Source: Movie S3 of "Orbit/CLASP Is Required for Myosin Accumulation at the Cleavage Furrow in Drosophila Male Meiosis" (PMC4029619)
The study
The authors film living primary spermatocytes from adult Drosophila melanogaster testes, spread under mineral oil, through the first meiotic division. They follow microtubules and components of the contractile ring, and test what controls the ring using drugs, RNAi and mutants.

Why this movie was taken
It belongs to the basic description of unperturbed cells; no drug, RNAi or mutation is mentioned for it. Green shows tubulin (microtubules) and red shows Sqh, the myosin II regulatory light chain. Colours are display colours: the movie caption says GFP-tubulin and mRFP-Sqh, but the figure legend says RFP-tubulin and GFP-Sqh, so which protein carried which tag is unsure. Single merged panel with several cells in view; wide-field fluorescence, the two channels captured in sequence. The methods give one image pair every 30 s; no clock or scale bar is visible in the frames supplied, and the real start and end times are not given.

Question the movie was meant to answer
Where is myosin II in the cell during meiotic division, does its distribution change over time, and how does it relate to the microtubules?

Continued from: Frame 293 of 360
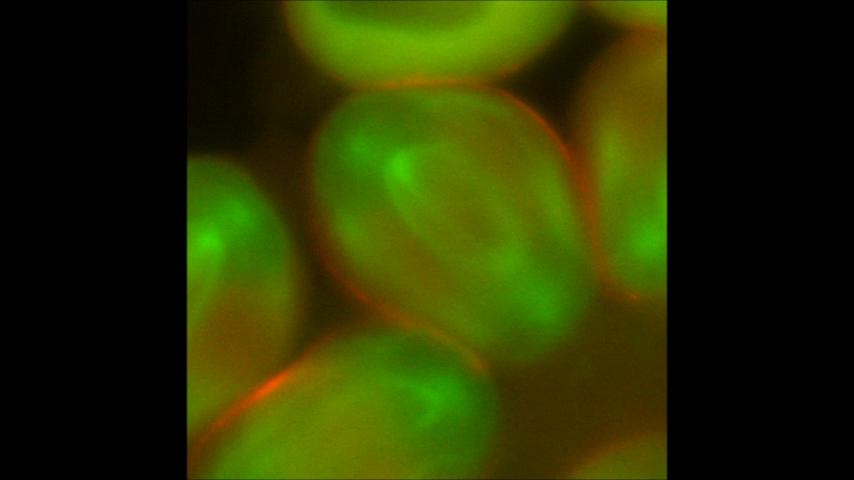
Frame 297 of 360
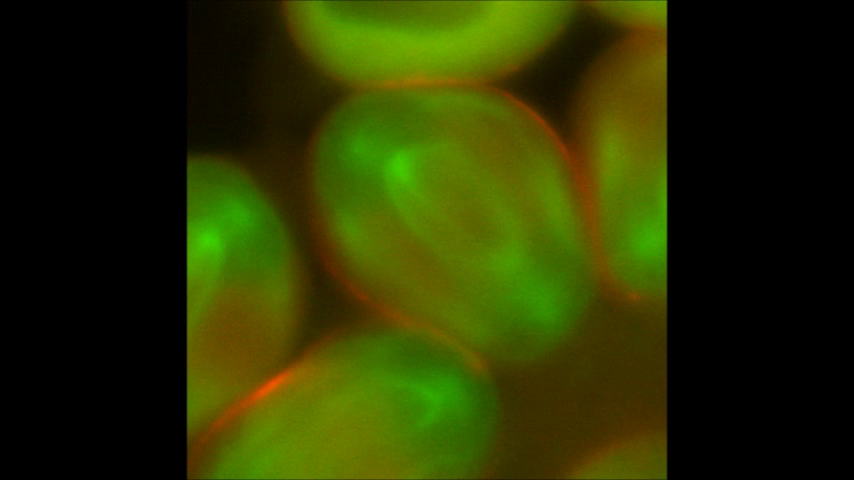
The spermatocytes have not visibly changed. In the central cell, both pairs of tubulin foci keep the wider spacing they had just reached, and Sqh still lines both flanks level with the spindle middle. The lines have not narrowed or brightened, and the cortex has not bent inward. The lower cell also keeps its short, thick Sqh segment without visible furrowing.

The match is close enough that these frames probably repeat one recorded image pair. The stillness therefore neither confirms anaphase onset nor shows that myosin recruitment has paused. If the two-sided Sqh pattern is an early ring, myosin is still spread over a broad equatorial zone and has yet to compact. Further spindle elongation, with the Sqh zone tightening or indenting on both flanks, would separate a real ring from a change of focus.

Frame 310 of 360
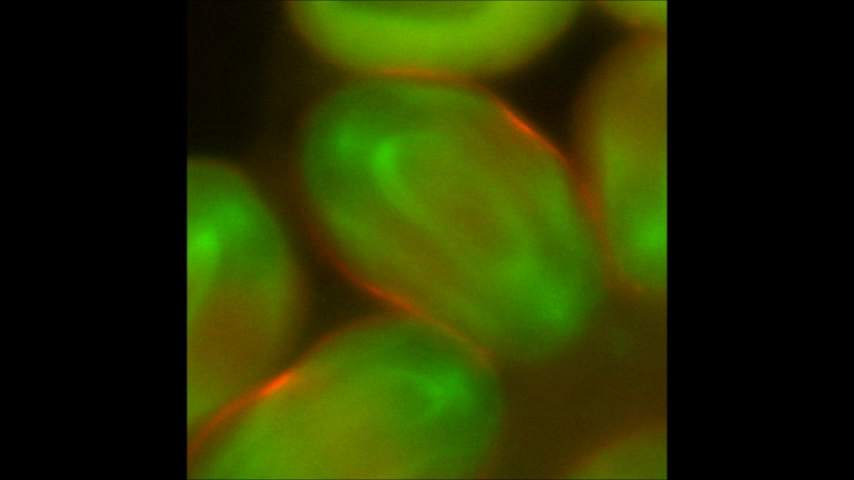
The central spermatocyte is now convincingly in anaphase, and its contractile ring is assembling and starting to pull. Its outer tubulin foci have moved about 9% further apart, well beyond earlier variation, and the inner pair by over 20%, although its lower member is diffuse. The spindle is therefore elongating, probably as motors slide microtubules apart and astral pulling draws the poles outward.

Myosin has compacted at the same time. On the shoulder facing open space, Sqh has condensed into a shorter, much brighter segment, matched by one on the opposite flank; both lie almost exactly level with the spindle midpoint. The cortex there has flattened and the gap between the two Sqh lines is about 12% narrower, so tension has probably begun before a clear furrow. This paired narrowing makes focus alone an unlikely explanation. Tubulin fibres outside the spindle now run along beneath both flanks and pass the equator just inside the Sqh segments, while no dense central bundle is visible. They are in the right place to carry the positional cue, as peripheral astral microtubules are thought to do in these cells (PMC8870657), though the movie does not test it.

The lower cell's Sqh segment has also shortened and brightened, strengthening its reading as a ring seen on one side.

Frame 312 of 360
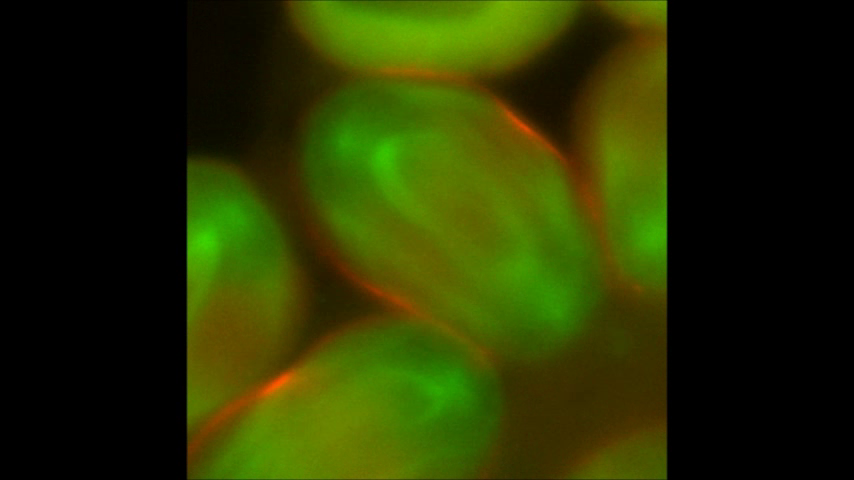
The spermatocytes have not visibly changed. The central cell keeps the spindle length it had just reached, Sqh still marks both flanks level with the spindle midpoint, and its flattened equator has not bent inward. These frames probably repeat one recorded image pair, so the stillness does not mean that anaphase or ring contraction has paused.

The lower cell's bright Sqh segment also holds its length. A faint Sqh haze extends from it into the lower cell's side of the contact, with no matching haze in the left neighbour. This would fit a ring belonging to the lower cell, seen edge-on at the bright segment and curving out of focus across its surface. Blur and cytoplasmic myosin could look similar, so ownership is only somewhat firmer, and the far side of that ring remains out of view.

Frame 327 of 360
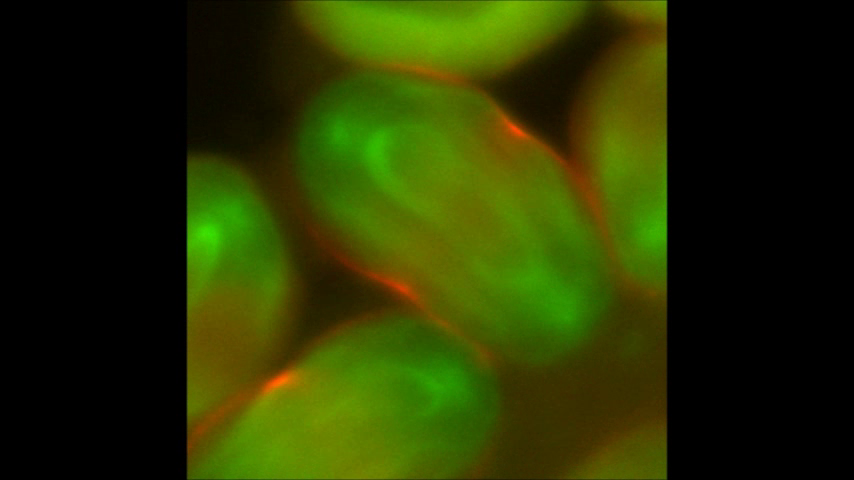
The central spermatocyte has begun furrowing: its actomyosin ring is now visibly pulling the cortex inward. On the flank facing open space, the flattened cortex has become a shallow notch with the brightest Sqh at its base, while a weaker notch forms opposite. The Sqh segments are about a third shorter and brighter, and the distance between them has fallen by roughly 9%. Myosin is probably drawing actin filaments together as recruitment continues. A Sqh haze spreading inward from the notch fits a ring curving out of focus over the cell surface.

Anaphase advances alongside, with the outer tubulin foci about 7% further apart and the inner pair also separating. The ring remains near the spindle midpoint. Peripheral tubulin fibres run lengthwise just inside both Sqh segments, but no compact central bundle has formed. Furrowing therefore starts while the microtubules nearest the ring are these outer ones, which keeps them the most plausible cue.

The lower cell's Sqh segment has thickened and its outline kinks slightly there, suggesting that it too is starting to constrict.

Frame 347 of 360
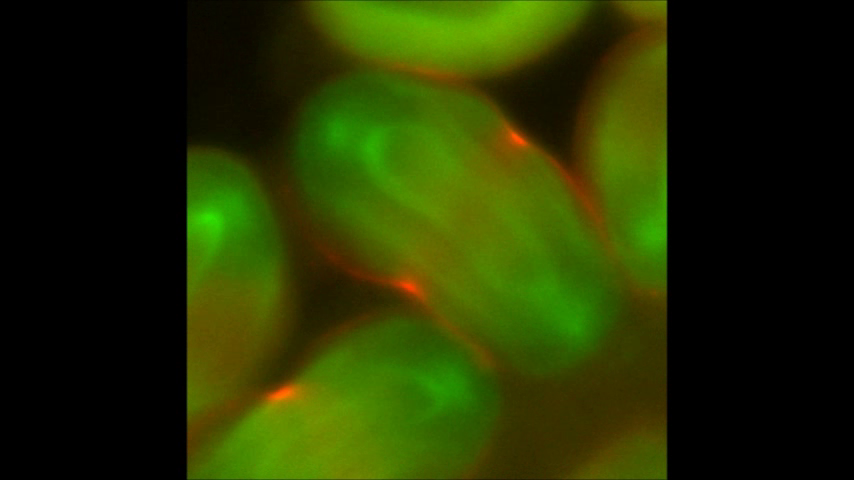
The central spermatocyte's actomyosin ring is tightening further, and the cleft is becoming two-sided. The flank facing the lower cell now has a clear notch with a short, bright Sqh segment at its base, while the opposite notch stays shallow. The gap between the two segments has narrowed by about 6%, making nearly a quarter since the paired Sqh lines appeared. Sqh beside the first segment has faded as the segment itself brightened, which fits myosin being drawn into the ring by cortical flow, or recruited there and lost elsewhere; these frames cannot separate the two.

Spindle elongation continues alongside: the outer tubulin foci are about 6% further apart, and the ring stays close to their midpoint. Tubulin fibres run both along the spindle and beneath the flanks, still without a compact central bundle. In these cells peripheral and interior microtubules are known to coalesce into the central spindle as ingression proceeds (PMC8870657), so this cell is probably still short of that stage.

The left neighbour has drawn away from the lower cell, yet the shortened Sqh segment stays on the lower cell's cortex while the line along their former contact fades. That cell therefore very probably owns the segment, as expected of its own contractile ring.

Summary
A spermatocyte first holds a bipolar spindle. It then separates its poles while microtubules spread across the equatorial flanks and myosin II gathers at the cortex there and pulls it inward. The 360 frames hold 21 distinct image pairs, each shown for about 17 frames. At 30 s per pair the movie would span about 10 minutes, but only if none was skipped, so minutes cannot be assigned firmly.

In the central cell the poles crept about 13% further apart by frame 70, reached a steady length around frames 210-260 about 19% beyond the start, and kept diffuse Sqh beside a metaphase-like spindle; settling and tilt could both explain the creep. The lower cell gained a one-sided cortical Sqh arc by frame 260. In the central cell the poles broke from their plateau at 276, as tubulin began to fill the tubulin-poor gaps beside the equator. By 293 broad Sqh lines flanked the equator, and by 310 Sqh was compacting and the cortex flattening. Notches appeared by 327 and deepened by 347, when the poles were roughly a third further apart than at the plateau and the Sqh lines about a quarter closer together than at 293. The movie ends with furrowing incomplete. Known biology suggests that falling Cdk1 activity permits Rho activation and so myosin recruitment (PMC6398982, fly cultured cells); neither was measured here.

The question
The movie answers clearly where and when myosin gathers, and suggestively how microtubules relate to it. Before anaphase, Sqh is diffuse, with cortical patches and probable ring canals but no equatorial band (frames 1, 87, 210). Just after elongation starts it lines a broad equatorial zone (293), then compacts into paired segments (310) that sit at the notches (327, 347). The segments stay level with the midpoint between the poles, so ring position follows the spindle axis. Peripheral tubulin starts bridging the equator one image pair before the paired Sqh lines appear, then runs just inside the Sqh segments, while no compact central bundle is seen. Wide-field blur, sequential channels, the incomplete furrow and the absence of any perturbation prevent a conclusion about which microtubules matter.

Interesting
1. Neighbouring spindle-stage cells gather myosin at different times: the lower cell by 260, the central by 293, while the left cell shows no ring at 347 in the part that is in view. If they share cytoplasm, local control may override a common signal. Asynchrony is fairly sure, sisterhood less so. Image whole cysts with a ring canal marker and a cyclin B reporter.

2. Peripheral microtubules reach across the equator before cortical Sqh appears, and furrowing begins without a detectable central bundle. This order fits earlier work in which peripheral astral microtubules specify the furrow and later coalesce with interior ones (PMC8870657). I am moderately confident, since this is one cell and tilt or blur could alter the tubulin pattern. Confocal imaging with a centralspindlin marker such as Pavarotti, plus local microtubule ablation, would test this.

3. A Sqh bar and loop at cell contacts persist through much of the pre-anaphase period, while equatorial myosin is absent. The bar keeps its length and width throughout that time. Probable ring canals may retain myosin independently of the signal that builds new rings. Persistence is clear, but identity is only likely. Co-label with a ring canal marker such as Pavarotti, and compare Sqh turnover by photobleaching there and in contractile rings.

